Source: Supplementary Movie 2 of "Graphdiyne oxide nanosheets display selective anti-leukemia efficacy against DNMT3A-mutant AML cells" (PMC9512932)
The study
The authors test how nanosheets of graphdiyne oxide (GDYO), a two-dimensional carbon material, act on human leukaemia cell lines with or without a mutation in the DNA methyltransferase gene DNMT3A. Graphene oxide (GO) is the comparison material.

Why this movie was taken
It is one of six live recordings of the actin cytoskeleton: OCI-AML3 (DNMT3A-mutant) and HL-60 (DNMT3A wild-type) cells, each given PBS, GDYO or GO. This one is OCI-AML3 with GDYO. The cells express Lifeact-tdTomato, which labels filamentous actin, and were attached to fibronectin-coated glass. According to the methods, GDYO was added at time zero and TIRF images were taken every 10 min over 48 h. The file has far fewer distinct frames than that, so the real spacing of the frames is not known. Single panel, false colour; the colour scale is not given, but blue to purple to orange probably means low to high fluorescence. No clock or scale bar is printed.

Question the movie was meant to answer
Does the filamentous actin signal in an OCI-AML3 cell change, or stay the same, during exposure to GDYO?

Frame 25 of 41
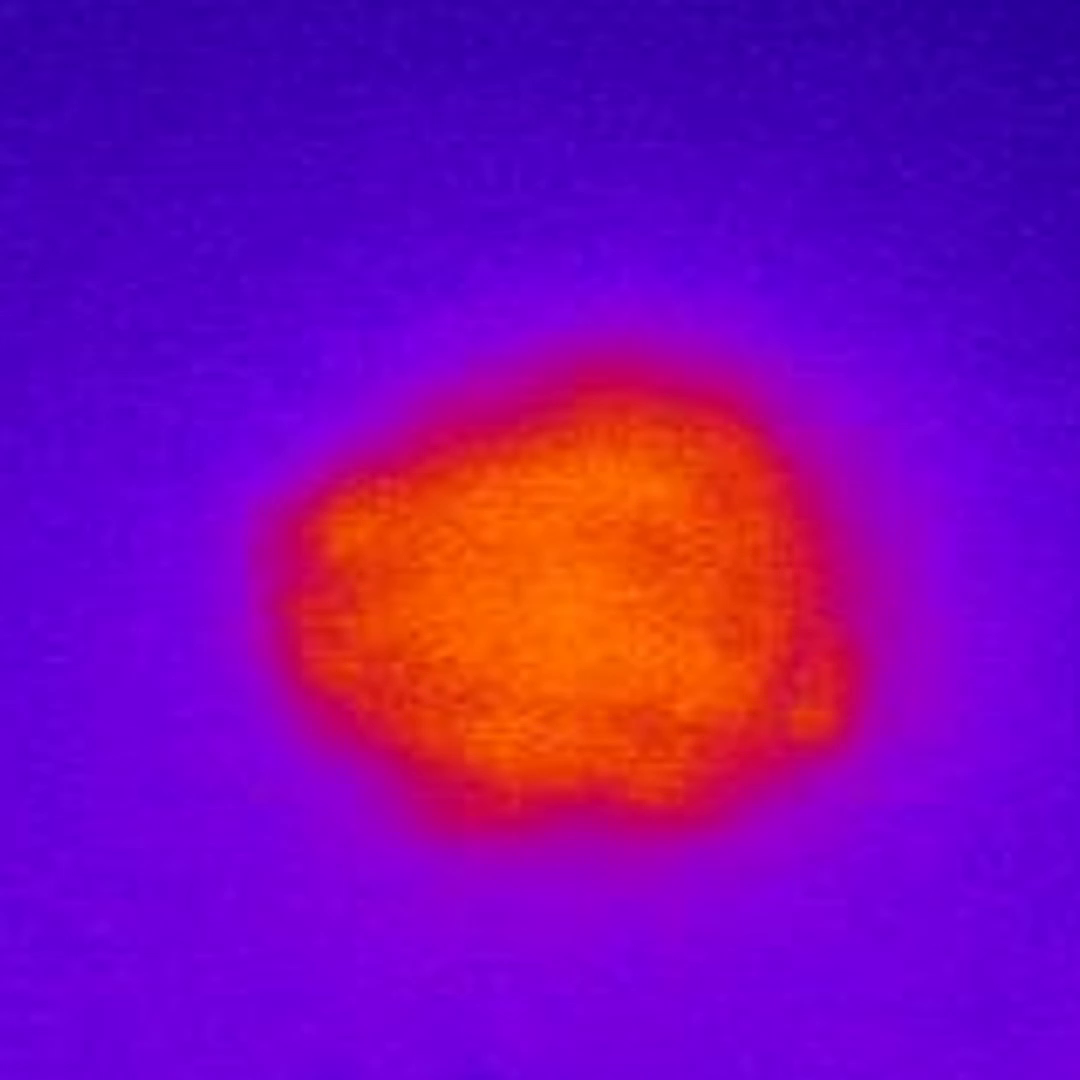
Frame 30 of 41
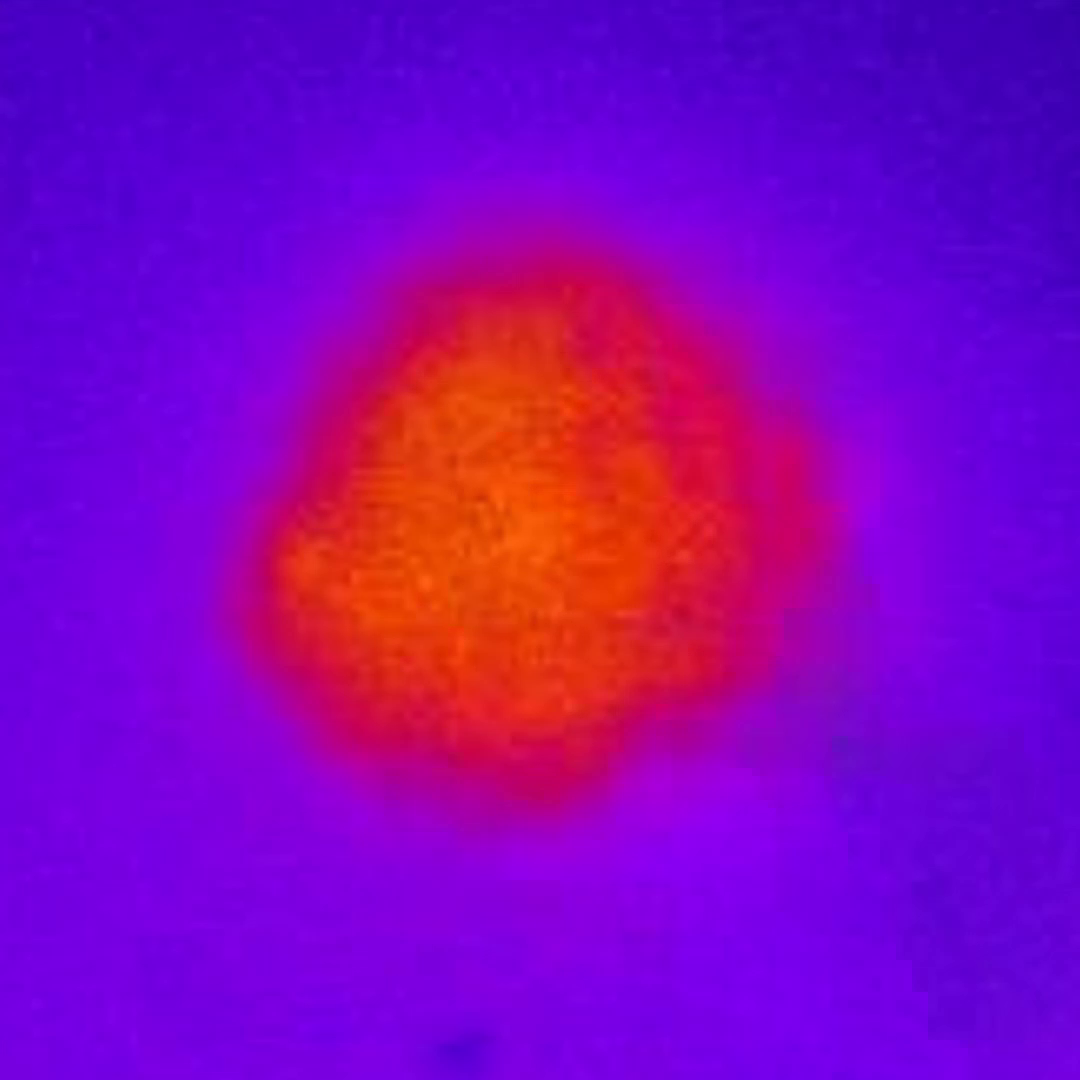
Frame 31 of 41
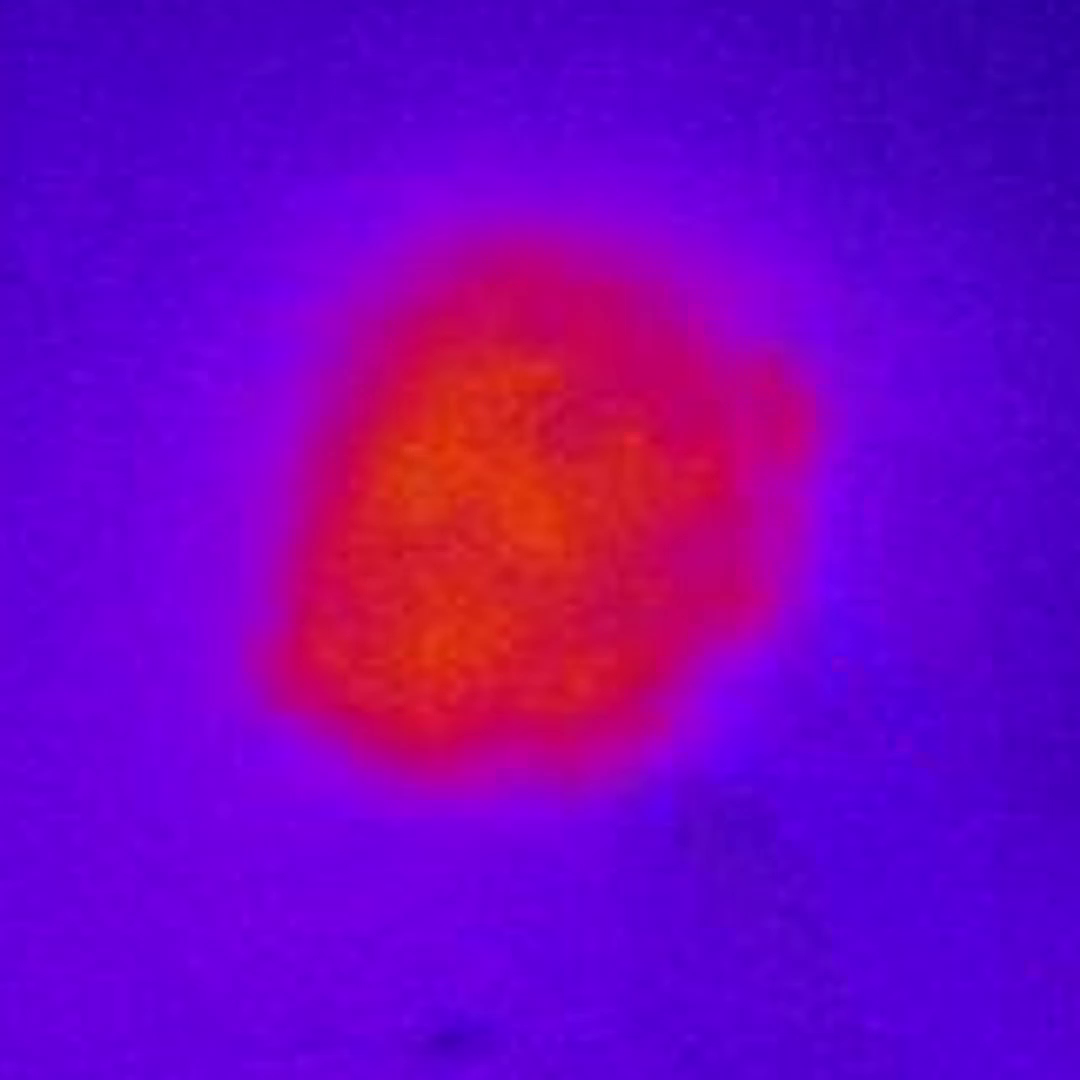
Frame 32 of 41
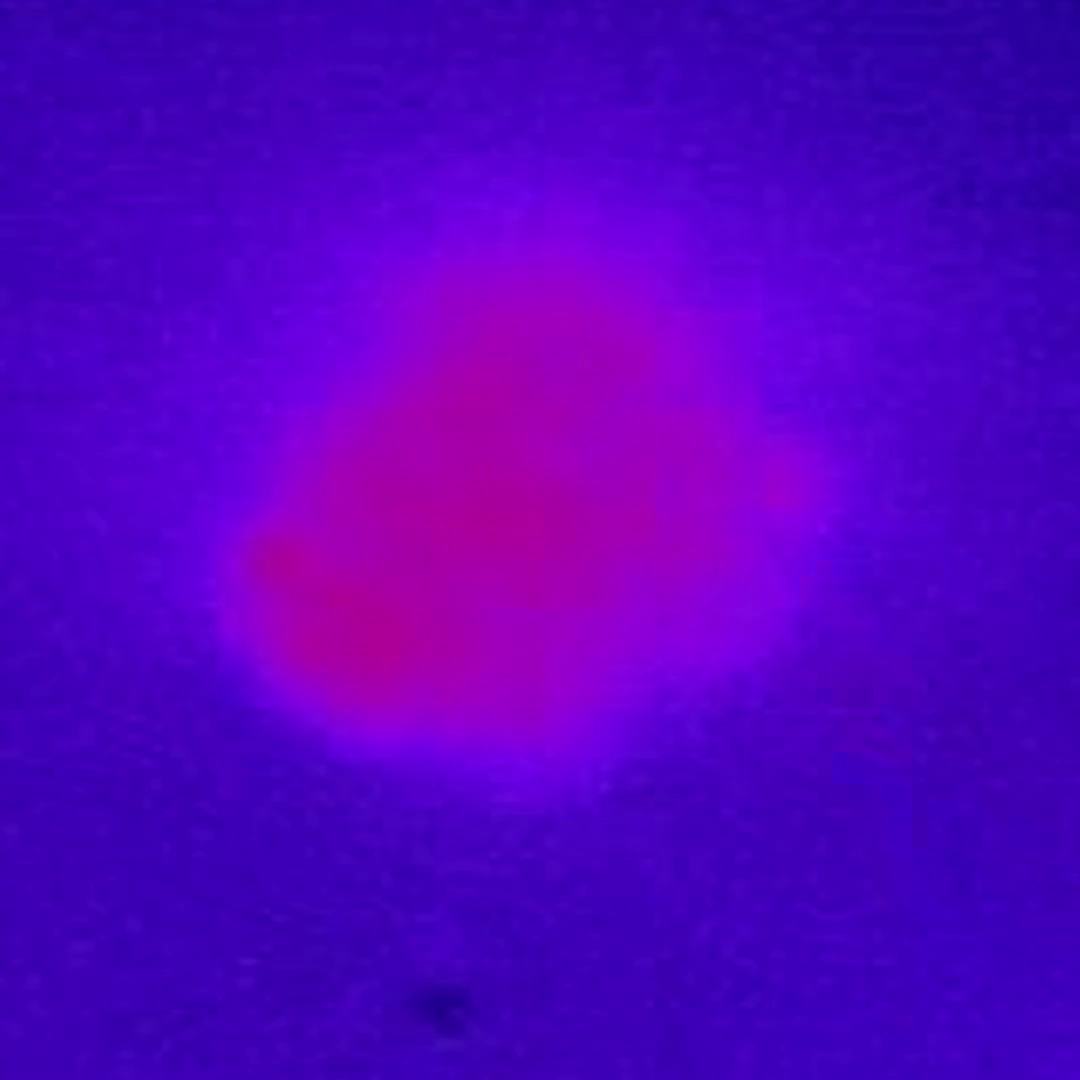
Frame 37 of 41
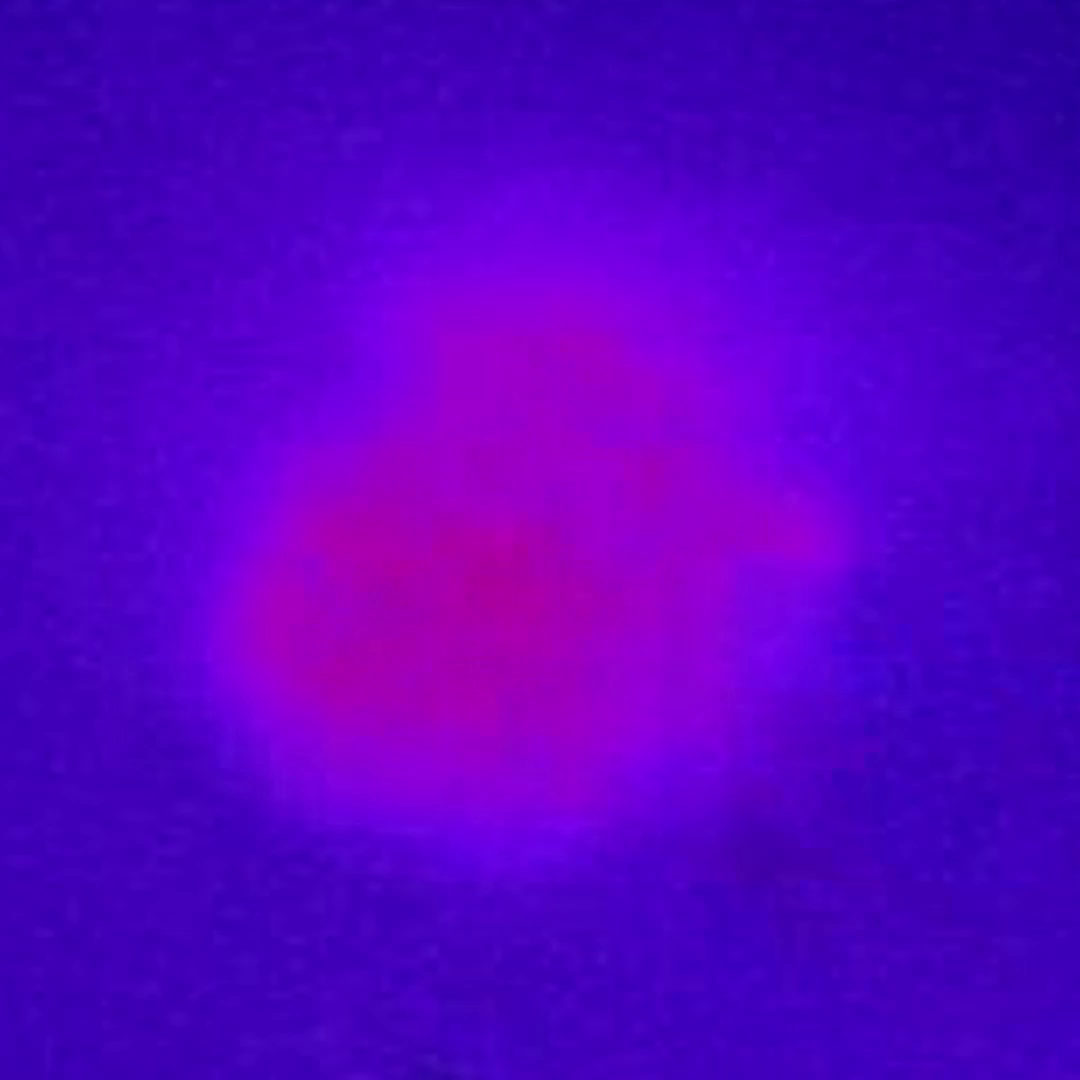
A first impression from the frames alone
Abrupt two-step loss of Lifeact signal, shared by cell and surrounding glow. Frames show the cell going from strong (30) to weaker and patchy (31) to weak and nearly even (32), then staying low. The glow dims in step with the cell. The background gives no reason for a sudden collapse after long stability. My notes found no comparable step in the five companion recordings. Established: filament disassembly alone does not destroy tdTomato, so a shared fall also fits probe leakage through a damaged membrane, bleaching or weaker light. Inference: this may be a threshold event, such as membrane failure, rather than progressive actin disassembly. The uneven frame holding means a hidden time gap could also make a slow loss look abrupt.

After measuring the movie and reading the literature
Leukaemia cell and its background dim together
In the single graphdiyne-oxide-treated leukaemia cell that was filmed, the actin-probe signal falls by a third between two stills while the cell-free background also falls, so the movie alone cannot say how much of the drop belongs to the cell.

A leukaemia cell (OCI-AML3) carrying the actin probe Lifeact-tdTomato dims strongly during exposure to graphdiyne oxide. The first reader saw an abrupt loss shared by cell and glow, and suggested a threshold event such as membrane failure. The evidence is one event in one cell. The tests that would name its cause (raw uncropped fields, neighbours or beads, timestamps, a membrane dye) cannot be run here.

The drop is in the file. After undoing the false colours, the cell core declines from 136 to 118 by frame 30, then reads 108 at frame 31, 72 at frame 32 and 60 at the end. It is one dominant step after a modest decline. Only 19 of 41 frames are distinct. Evenness and sharpness of the cell hardly change at the step, allowing for the unknown camera offset.

The surroundings complicate it. Background below the cell is brighter than background above it at equal distance; that difference goes from 14 to 6 to 2 over frames 30 to 32, while core contrast goes 74, 66, 35. Probe leaking from one cell does not readily explain this. Nor does even dimming, since the gradient falls much further than the cell. Against a single technical event, much of the gradient is gone by frame 31, before the main cell drop. An uneven change in the recording on top of real signal loss is my leading reading, but a neighbour lost below the crop, coinciding with a genuine cellular change, also fits.

None of five companion movies has such a joint step. In one, with GO, cell and background dip together and recover, and its cell drops 18% in the last frame with the background almost unchanged. Sizeable fluctuations thus occur without graphdiyne oxide. With one treated OCI-AML3 movie, repetition cannot be tested.

The paper already displays the drop. The Supplementary Fig. 32b inset is bright at 16 h and dim at 24 h, background included, so the change may have taken up to eight hours if that labelling holds. The 20-cell curve around it is only about 6% down at 24 h with small error bars; the example is atypical or was scaled or measured differently. The text reports reduced cortical actin and mentions neither step nor background.

Membrane failure stays possible, since leakage is a known cause of fluorescent protein loss (PMC6100089), but it is untested. Western blot, phalloidin and polymerisation assays in the paper support actin loss separately. What remains is a caution: this movie is weak evidence for the time course of actin loss.

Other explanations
1. Membrane failure with probe loss (about 15%). For: apoptosis rises under GDYO; dented, holed surface by SEM; leakage through a perforated membrane is a known cause of GFP loss. Against: does not explain the uneven background loss; about half the net signal remains in the same outline. No dye, so untested.
2. Actin disassembly and/or detachment from the TIRF field as main cause (about 25%). For: western blot, phalloidin and polymerisation data; slow decline before and after. Against: does not predict the background change; sharpness hardly changes.
3. Bright neighbour or debris below the crop lost in the same interval (about 15% as source of the background fall). Fits gradient loss coming slightly earlier than the core drop; untestable in the crop.
4. Hidden time gap (very likely contributor to abruptness): inset bright at 16 h, dim at 24 h; 19 distinct frames over a nominal 48 h average about 2.7 h.
5. Bleaching (under 5%): other movies lose 0-26% first to last, without a joint step.
6. Quenching by GDYO (low, untested): known for graphene oxide and dyes (listings only).
Percentages for main cause of the cell step leave the remainder to mixtures.

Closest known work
Nearest: PMC9512932 (source, opened). Same experiment; its inset already displays the drop. Left over: the joint background fall, and the mismatch between inset and curve, which are cautions about the data rather than new biology.
PMC6100089 (opened): GFP loss at the end of cell death attributed to leakage and degradation after membrane perforation; apoptotic cells keep GFP. No actin probe, no single-cell time-lapse.
PMC8720079 (opened): pore formation in secondary necrosis is gradual and passes dextrans; L929 cells, no Lifeact.
PMC7521503 (opened): graphene oxide disrupts HeLa actin in a dose-dependent way, endpoint images; no live step.
PMC8355332, PMC11235939, PMC9319665: listings only, not opened.

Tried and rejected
Even dimming as the sole cause: rejected, background gradient fell far more than cell contrast. Loss from this cell as sole cause: unlikely given the uneven background at matched distance, but not excluded if something below the crop changed separately. Strong defocus at the step: not supported, though the sharpness test depends on offset (slight rise or about 5% fall). Dust speck as intensity reference: uninformative (offset bootstrap -139 to 700). Near-duplicate frames: 27 and 28 only, not at the step. Lower-right patches look like compression residue and were left out of the bottom band. File timing could not be recovered from decoded frames.

